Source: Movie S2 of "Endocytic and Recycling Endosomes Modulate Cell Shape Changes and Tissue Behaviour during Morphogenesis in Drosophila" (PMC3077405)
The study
Dorsal closure is the stage at which a gap in the dorsal epidermis of the Drosophila embryo, initially filled by a second epithelium, the amnioserosa (AS), is closed. The authors express dominant negative forms of Rab5 (to block endocytosis) or Rab11 (to block recycling) in the AS, the epidermis or everywhere, and examine cells and tissues in fixed and living embryos.

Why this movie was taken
It is the live recording of an embryo with Rab5DN driven in the AS, to be compared with a wild type embryo filmed with the same marker. Ubi-DE-CadherinGFP (white), present in all cells, labels the apical cell outlines. Single panel, dorsal side imaged from about stage 13. About 50 confocal sections 1 µm apart were collected every 2 min; how they were combined for display is not stated. The printed clock runs from 0 to 358 min. Scale bar 50 µm.

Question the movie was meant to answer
When Rab5 function is blocked in the AS, what do the shapes and apical outlines of AS cells look like over time, and how does closure proceed?

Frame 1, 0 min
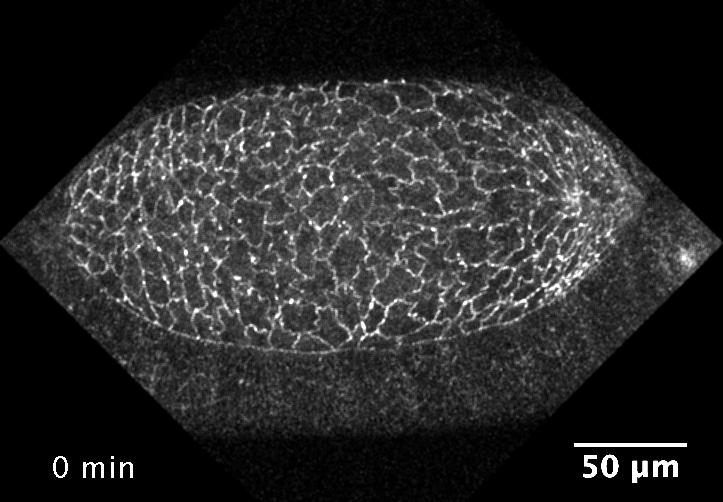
The amnioserosa (AS) is a sheet of large, flat cells spanning the dorsal gap, flanked by the epidermis that will eventually cover it. From other work, closure combines pulsed and progressive apical contraction of AS cells by actomyosin, tension in an actin cable along the epidermal leading edge, and zippering of the two flanks at the canthi. DE-cadherin junctions carry these forces between cells. As a cell's apical face shrinks, surplus junctional membrane must be removed, and Rab5 directs endocytosed membrane and cadherin to early endosomes. Blocking Rab5 in the AS asks whether its cells can shorten and straighten their contacts without that removal.

Here the AS is still wide open, roughly 250 by 120 µm, and its cells keep broad apical faces. Many have wavy, lobed contacts, suggesting more junction length than their area needs and little tension along it. DE-cadherin is uneven, with bright spots along contacts and at some vertices, and fainter stretches between. About 30 µm inside one end of the gap, AS contacts radiate from a bright focus like a rosette, probably a local apical contraction or a cell leaving the sheet; the canthus itself lies farther out. Early wild-type AS cells also have wavy contacts, with straightness before contraction reported to be about the same with and without Rab5DN (PMC6291457), so this frame alone cannot assign the waviness to Rab5DN; what matters is whether the contacts straighten as the cells contract.

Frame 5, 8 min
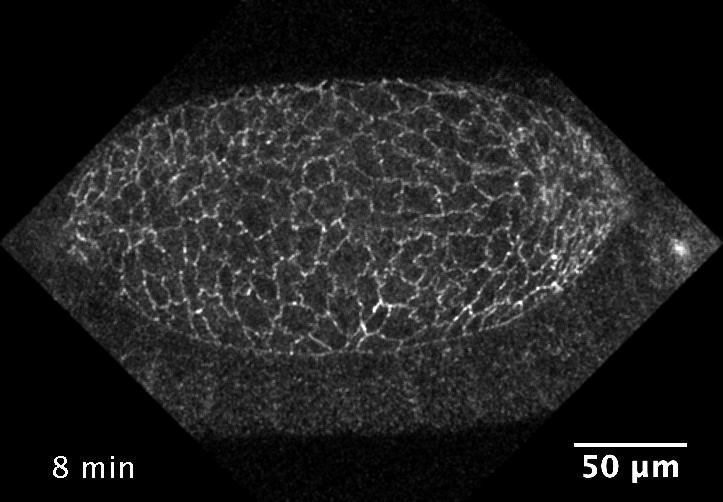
The AS cells are actively changing shape, but this has not yet turned into net closure: individual contacts bend, kink and relax from one 2 min sample to the next, while the gap keeps its width and nearly its length. Near one flank, a group of contacts becomes bright and folded, then crowds into short, closely spaced segments by about 4 to 6 min, before looking fainter. This is probably a local apical contraction gathering slack junction. Nearby, a small cell keeps its place while its outline goes from angular to rounder. Wild-type AS cells pulse with periods of a few minutes (PMC4656187), so such movement suggests that the actomyosin machinery still works under Rab5DN, though 2 min sampling is too coarse to time the pulses.

Contacts remain largely wavy, so the fluctuations have not pulled them taut. The rosette inside one end comes apart: its focus dims from about 4 min and by 8 min the contacts no longer converge there, which fits a transient local contraction better than a lasting structure. The gap's tip beyond it draws in by about 5 µm, but the epidermis past the tip shifts partly with it. The general DE-cadherin dimming may be bleaching or a focus shift, so it does not show junction loss.

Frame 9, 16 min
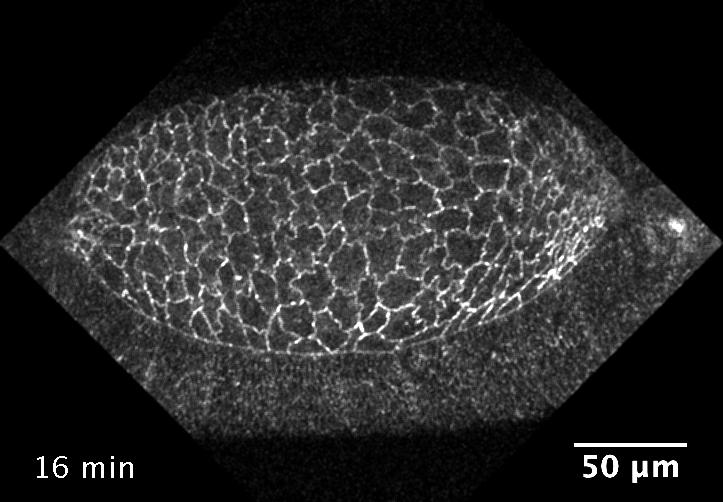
The AS cells keep remodelling their contacts without yet shrinking the tissue: the gap holds its width and nearly its length, and the canthi have not clearly advanced. Near the canthus with the crowded cells, an AS cell gains straighter, angular borders by 14 to 16 min, suggesting a local rise in tension. Many cells in the middle of the sheet still have scalloped outlines, so any tautening is patchy and the surplus junction length persists. Failed membrane removal under Rab5DN could explain this, but so could the early stage, when wild-type contacts are also wavy.

Along one flank near that canthus, narrow AS cells lie side by side, aligned obliquely to the epidermal edge, probably reflecting anisotropic stress where the gap tapers. Small profiles at the tip shift between elongated and rounder without a lasting trend.

DE-cadherin recovers across the sheet, so the earlier dimming was probably a focus or depth change rather than bleaching; because the epidermal background also brightens, this is not evidence of cadherin build-up.

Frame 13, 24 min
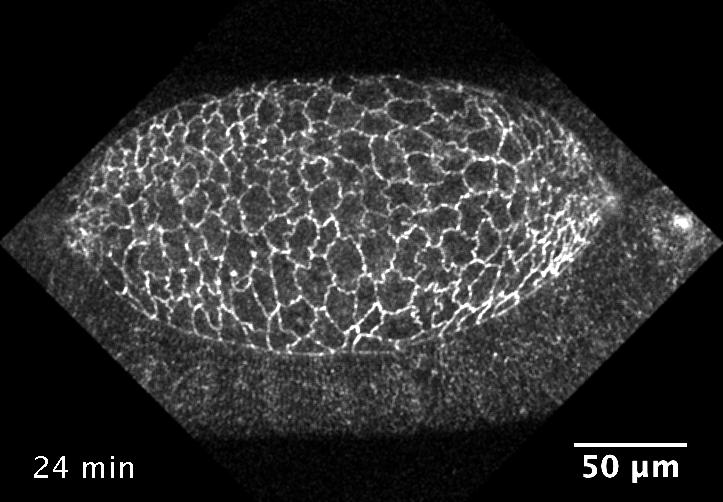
The AS cells are still exchanging shape with their neighbours rather than losing apical area together: the gap keeps its width, and only one canthus edges in, by about 3 µm here and roughly 10 µm since the start. In the middle of the sheet, some cells round up into smooth ovals while adjacent cells stay scalloped, as expected if contractile tension rises and falls cell by cell.

A cluster near one flank, just inside the obliquely aligned cells, keeps tightly zigzagged contacts throughout these 8 min. A few cells away, contacts beside the epidermal edge remain straight and bright. Such persistent buckling suggests junction length that is neither pulled out nor removed, which would fit blocked Rab5-dependent uptake. However, the wild-type embryo filmed with the same marker also has broadly wavy AS contacts at clock 0 and 40 min, so wavy contacts at this stage do not by themselves point to Rab5DN.

Narrow, elongated profiles are now clearer on the opposite flank near the same canthus too, so anisotropic stress probably acts on both sides of the taper. DE-cadherin looks brighter along most contacts, but focus could explain this, so it is weak evidence for retention.

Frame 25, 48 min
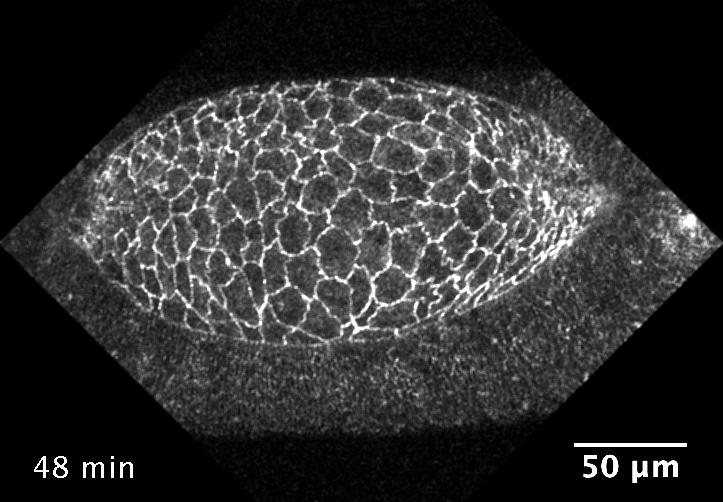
The AS cells are beginning to draw the tissue in, but only slightly: one flank's epidermal edge creeps inward by roughly 4 µm over these 24 min, while the opposite flank hardly moves and neither canthus clearly zippers. A small tilt of the embryo could produce part of that shift.

Many cells in the middle of the sheet and beside the advancing flank now have rounder or more polygonal outlines with straighter contacts. This suggests that tension has begun to take up slack there, so Rab5DN does not prevent tautening everywhere. Straightening alone does not show that junction membrane is being removed, because cells can also pull contacts straight by changing shape.

The zigzag cluster near the tapered end remains buckled, though less sharply by 48 min, and other cells keep scalloped borders. Such folds outlast the few-minute pulses known from wild type, so retained junction length remains plausible. Near the same canthus, cells look more crowded, and one short contact stays thick and DE-cadherin-rich around 40 to 44 min, probably gathered by local contraction.

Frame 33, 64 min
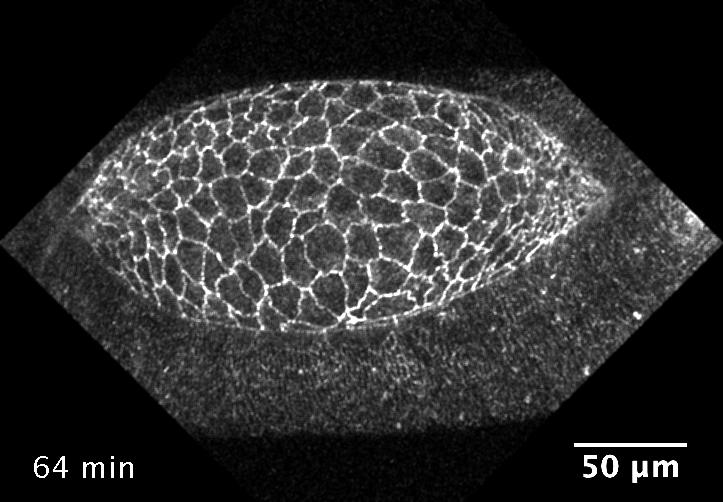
The AS is now narrowing for real: one flank's epidermal edge moves inward by about 5 to 6 µm, mostly after 54 min, while the opposite edge advances little. That is faster than the earlier creep, though some embryo roll could contribute to the asymmetry. Gap length barely changes, so there is little sign of zippering, although the less defined canthus becomes more pointed.

Both leading edges now trace smoother, more continuous DE-cadherin lines, as expected if the epidermal actin cable is tightening; the movie does not show actin. Beside the advancing edge, one AS cell is drawn out parallel to the epidermis.

More cells in the middle have straight-sided, polygonal outlines, extending the tautening seen by 48 min. The zigzag cluster still flexes and persists in part, while its neighbours toward the canthus stay narrow and oblique. Rab5DN has therefore not stopped closure from starting; partial block, or tension pulling slack contacts straight without endocytosis, could explain this.

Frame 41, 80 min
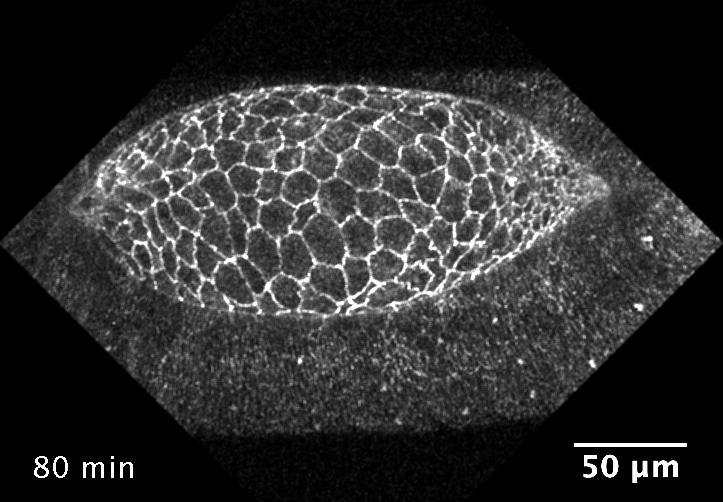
The AS keeps narrowing, and both flanks now contribute: one epidermal edge advances by about 6 µm and the opposite one by 2 to 3 µm, at a fairly steady pace. Gap length scarcely changes, so closure so far looks driven by AS contraction and leading-edge tension rather than zippering, although some roll could still exaggerate the asymmetry.

The loss of area is uneven. Many central cells keep broad faces with increasingly straight, polygonal contacts, whereas the AS cell lying along the faster edge is squeezed into a thinner strip. Its thick, DE-cadherin-rich contacts at the edge thin out by 80 min, suggesting transiently bunched junction rather than permanent build-up.

The nearby zigzag cluster stays sharply folded even as the tissue narrows. Tension is therefore not reaching every contact equally, and these cells probably carry junction length they cannot remove, consistent with Rab5DN but still lacking a stage-matched control. Near the sharper canthus, a compact DE-cadherin spot persists from 74 min, possibly a small cell constricting its apex.

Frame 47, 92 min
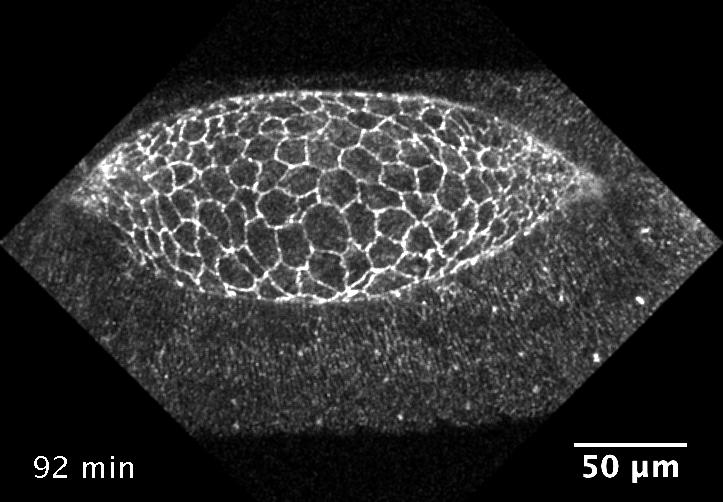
The AS keeps contracting across its width: the gap narrows by about 9 µm in 12 min, one epidermal edge advancing roughly 6 µm and the other about 3 µm. Its length changes much less, so AS contraction and leading-edge tension still probably outweigh zippering. The less defined canthus does become brighter and more tapered, with small AS profiles crowding there.

The main change is in the zigzag cluster, whose contacts unfold from about 84 min into the straighter sides of small polygonal cells, with only some kinks left by 92 min. This weakens the earlier suggestion that these cells were stuck with junction length they could not remove: rising tension may have pulled out the folds, or residual endocytosis under partial Rab5DN block may have taken up slack. Outlines alone cannot separate these.

Central cells remain broad and mostly polygonal, while those along the faster edge stay squeezed into narrow strips, so area loss remains uneven.

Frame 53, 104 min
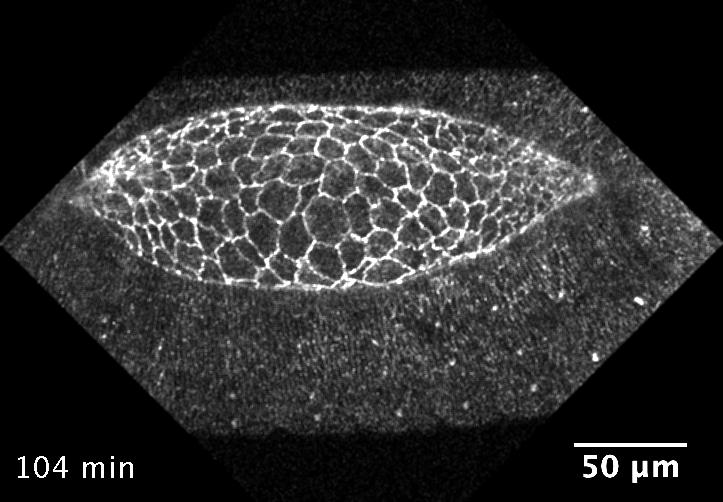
The AS is now contracting across its width from both sides: the gap narrows steadily by about 11 to 12 µm in 12 min, with each epidermal edge advancing roughly 6 µm. This makes embryo roll a less likely main cause of the earlier asymmetry. Gap length shrinks only slightly, so AS contraction and leading-edge tension still appear to outweigh zippering.

Along the flank that had lagged, AS cells flatten into profiles elongated parallel to the epidermis, probably as the edge advances over or against them, though tissue curvature could foreshorten them. At the opposite edge, a thin strip-like cell keeps thick, DE-cadherin-rich contacts throughout, which could reflect bunched or unremoved junction.

Area loss remains uneven. One broad central cell barely shrinks, while between it and a neighbour a small cell's contacts kink and shift, consistent with local contraction. Several nearby contacts look thicker and kinked again by 104 min, so tautening is not uniform; whether Rab5DN causes this needs the wild type.

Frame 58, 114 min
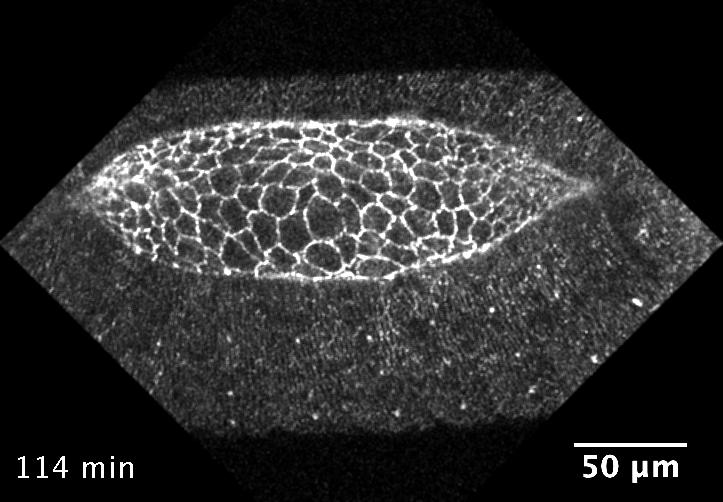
The AS is still shrinking across its width, now mainly by compacting the rows of cells beside the flank that had lagged. That epidermal edge advances about 7 µm in 10 min and the opposite one 3 to 4 µm, while the broad central cells barely move or shrink, so embryo roll is an unlikely cause of the asymmetry. Gap length hardly changes, although the less defined canthus tapers further, so zippering still contributes little.

Beside the faster edge, a rounded AS cell shrinks progressively from 104 to 112 min into a small, flattened profile within a group of crowded cells with thick, DE-cadherin-rich contacts. This probably combines apical contraction with compression by the edge; curvature may exaggerate the flattening. Rab5DN therefore does not prevent individual cells from losing apical face. The thick contacts could reflect junction gathered faster than it is removed, or simply crowding.

At the opposite edge, the strip-like cell's thick contacts collapse into a short, bright knot, making them look increasingly like bunched junction.

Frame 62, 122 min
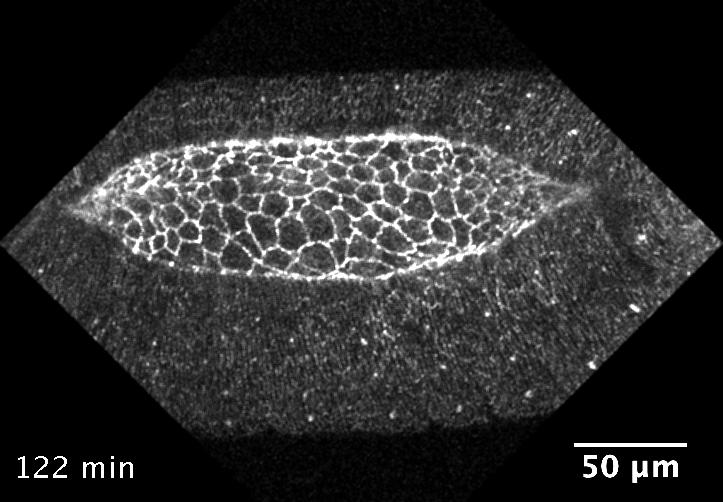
The AS keeps losing width, about 8 µm in 8 min at mid-length, while its length shortens by only a few µm. AS contraction and leading-edge tension therefore still outweigh zippering. Nearly all the displacement is at the previously faster epidermal edge. Both canthi and the nearby epidermis also shift slightly toward the opposite flank, so roll or drift probably exaggerates this asymmetry, although it cannot easily account for the narrowing itself.

Beside the advancing edge, AS cells stay flattened in crowded rows with thick, kinked contacts. Farther in, a rounded cell shrinks modestly, and the broad central cell loses some width and becomes more upright. Its neighbours have mostly straight sides, so contraction is spreading into the middle.

At the opposite edge, the DE-cadherin-rich knot thins into a compact vertex with straight contacts radiating from it. Its bunched junction was therefore largely transient: it may have been pulled out by tension or removed by residual endocytosis, which outlines cannot distinguish.

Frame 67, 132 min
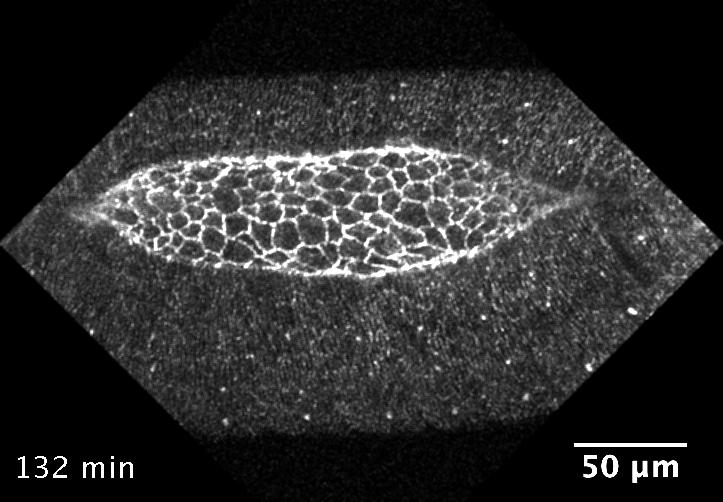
The AS is still losing mostly width, but it has begun to shorten as well: at mid-length the gap narrows by about 10 µm in 10 min, slightly more per minute than the mean since 80 min, while the AS-filled opening shortens by roughly 8 to 10 µm. The loss of length is at the sharper canthus, where the flanks come together and leave a thin DE-cadherin tail. The tail's outer tip stays put while the open part retreats, as expected if zippering is starting there; a wild-type embryo with this marker leaves similar tails at both ends. The canthi and nearby epidermis also shift about 1 to 3 µm toward the slower flank, so drift or roll again accounts for part of the asymmetry.

The faster epidermal edge no longer advances evenly. One stretch is pulled in further than its neighbour, leaving a step from about 128 min, next to crowded, flattened AS cells with thick DE-cadherin contacts. Roll should not bend an edge this locally, so those cells are probably pulling harder, or resisting less.

At the opposite edge, a large rounded cell flattens against the epidermis, while the broad central cell shrinks only slightly. Thick, kinked contacts now border more cells, consistent with junction concentrating faster than it is cleared under Rab5DN, but crowding alone could do this.

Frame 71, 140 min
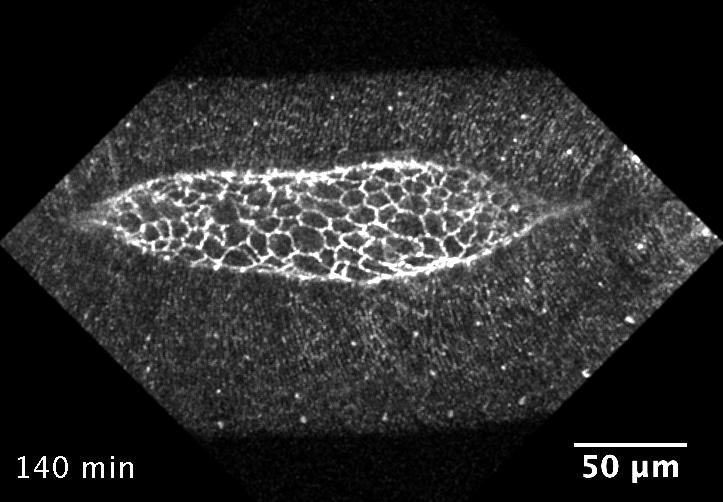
The AS is still losing width, but more slowly: the gap narrows by about 5 µm in 8 min at mid-length, roughly two-thirds of the previous pace. The opening also keeps shortening, by about 5 µm, as the flanks draw together behind the sharper canthus and lengthen its thin tail, so slow zippering continues there. The faster epidermal edge appears to advance about 7 µm while the opposite edge moves outward by about 1 µm. The epidermis near that canthus shifts the same way by about 3 µm, so drift or roll explains much of the asymmetry, and true advance is more even. The step in the faster edge persists, about 5 µm deep, so the local difference in pull or resistance lasts.

Beside that edge, AS cells form increasingly compact, elongated rows, while the broad central cell shrinks only slightly. At the opposite edge, a DE-cadherin-rich knot opens by 138 to 140 min into a small four-sided cell with thick borders. At least some apparently bunched junction is therefore the crowded perimeter of a tiny apical face, which weakens such knots as evidence of retained membrane under Rab5DN.

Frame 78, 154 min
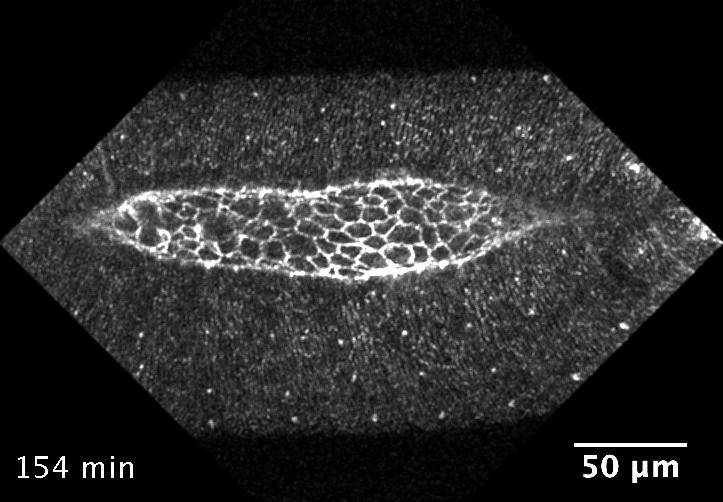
The AS goes on losing width: the gap narrows by about 10 to 11 µm in 14 min at mid-length, a little faster than over the previous 8 min but slower than the earlier peak. Most displacement is at the faster epidermal edge. The nearby epidermis shifts the same way by a few µm, so drift or roll again exaggerates the asymmetry. The step in that edge persists.

Many AS cells are now flattened across the gap into profiles elongated along it, and the broad central cell also shrinks. The small four-sided cell at the opposite edge is squeezed into the thick DE-cadherin band there, probably compressed by the epidermis or starting to be covered.

Near the blunter canthus, by 152 to 154 min some cells look broad with blurred, faint borders beside small cells with thick ones. They may be relaxing and stretched by contracting neighbours, or dipping out of focus. At the sharper canthus the smallest profiles fade and the clear opening retreats by several µm behind a lengthening, hazy tail. This fits continued slow zippering, although cells sinking from view could exaggerate it.

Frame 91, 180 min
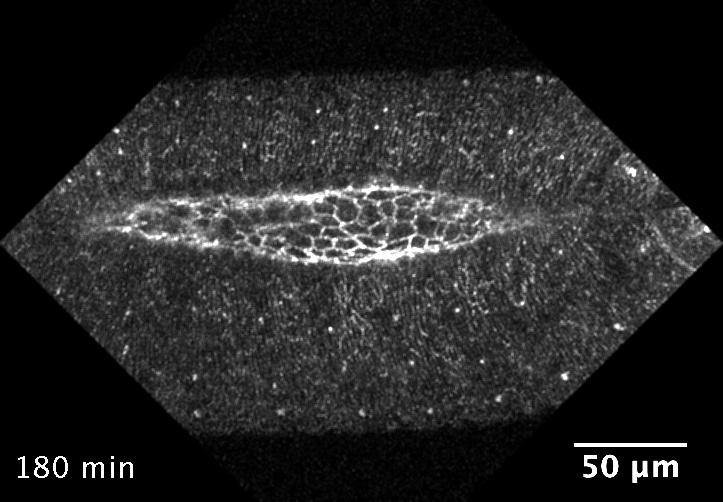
The AS is now closing unevenly along its length: the blunter half narrows by about 12 µm in 26 min, from roughly 32 to 20 µm, while the widest part loses only 8 to 9 µm. That is slower there than before. The canthi hardly shift across the embryo, so drift explains little. The rounded canthus becomes pointed by about 168 min, but its tip advances only a few µm, so this is mostly the flanks converging, perhaps preparing for zippering.

In the wider half, AS cells stay small and polygonal with many straight contacts. Beside the edge opposite the step, they are packed into flattened rows, and thick DE-cadherin-rich contacts align into oblique bundles by 172 to 176 min. Crowding or slow junction clearance under Rab5DN could both produce these.

Several borders that blurred near the blunter canthus at 154 min sharpen again by 168 min, favouring focus or transient shape change over lasting junction loss. By 180 min that half is faint again, possibly sinking beneath the epidermis.

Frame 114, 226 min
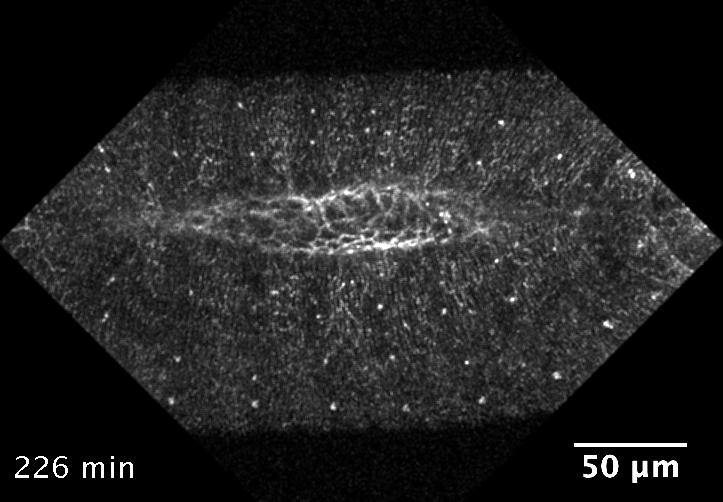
The AS is now closing mainly from its end. The visible opening shortens from roughly 168 to 132 µm, most of it after about 204 min, while the widest part loses only about 4-5 µm, nearly all before 200 min. The formerly blunt canthus accounts for most of this, retreating some 25 µm as its flanks meet. This fits zippering at last taking over from AS contraction, although fading of the deeper AS could exaggerate the tip's advance.

In that half, AS borders become broad and blurred, supporting the idea that these cells sink beneath the epidermis. At the step, the edge sharpens into a notch, with a DE-cadherin-rich contact running inward from it, probably a local pull. Crowded, flattened cells and thick contacts persist along the opposite edge.

Bright puncta appear near the other canthus by about 210 min and persist. They could be cadherin aggregates or remnants of an extruding AS cell, and cannot be assigned to Rab5DN from this movie.

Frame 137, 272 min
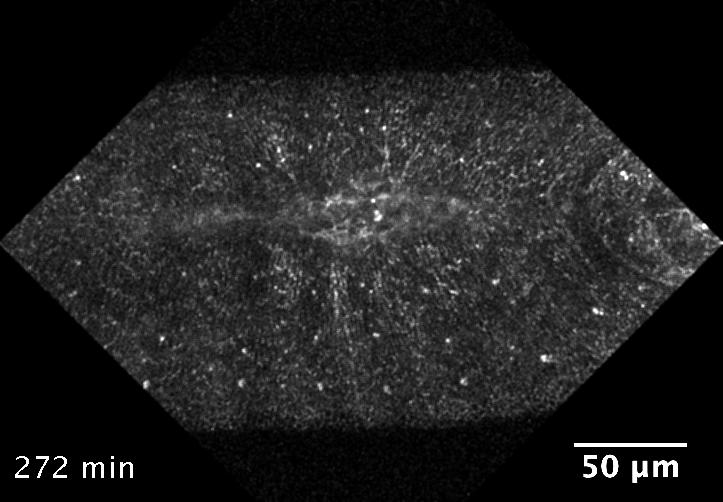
The amnioserosa (AS) is now disappearing beneath the epidermis from both ends. The sharply outlined network shortens from about 130 to 40 µm in 46 min, while mid-gap width falls only from about 29 to 21 µm. The half with the formerly blunt canthus goes first: its cells blur out by 242 min, bringing the seam to the old notch, and the other end then retreats more slowly. A hazy DE-cadherin band persists under that seam, as expected if internalised AS cells still carry cadherin. This supports zippering plus sinking, but fading makes the true junction of the epidermal edges hard to place.

The puncta travel inward with the retreating canthus, well beyond embryo drift, so they probably belong to the AS or canthus. Rows of epidermal cells now fan toward the remaining opening, suggesting concentrated pull there.

The thick AS contacts along one edge break up from 248 min and nearly vanish. Sinking and general dimming could explain this, so it does not show junction clearance despite Rab5DN.

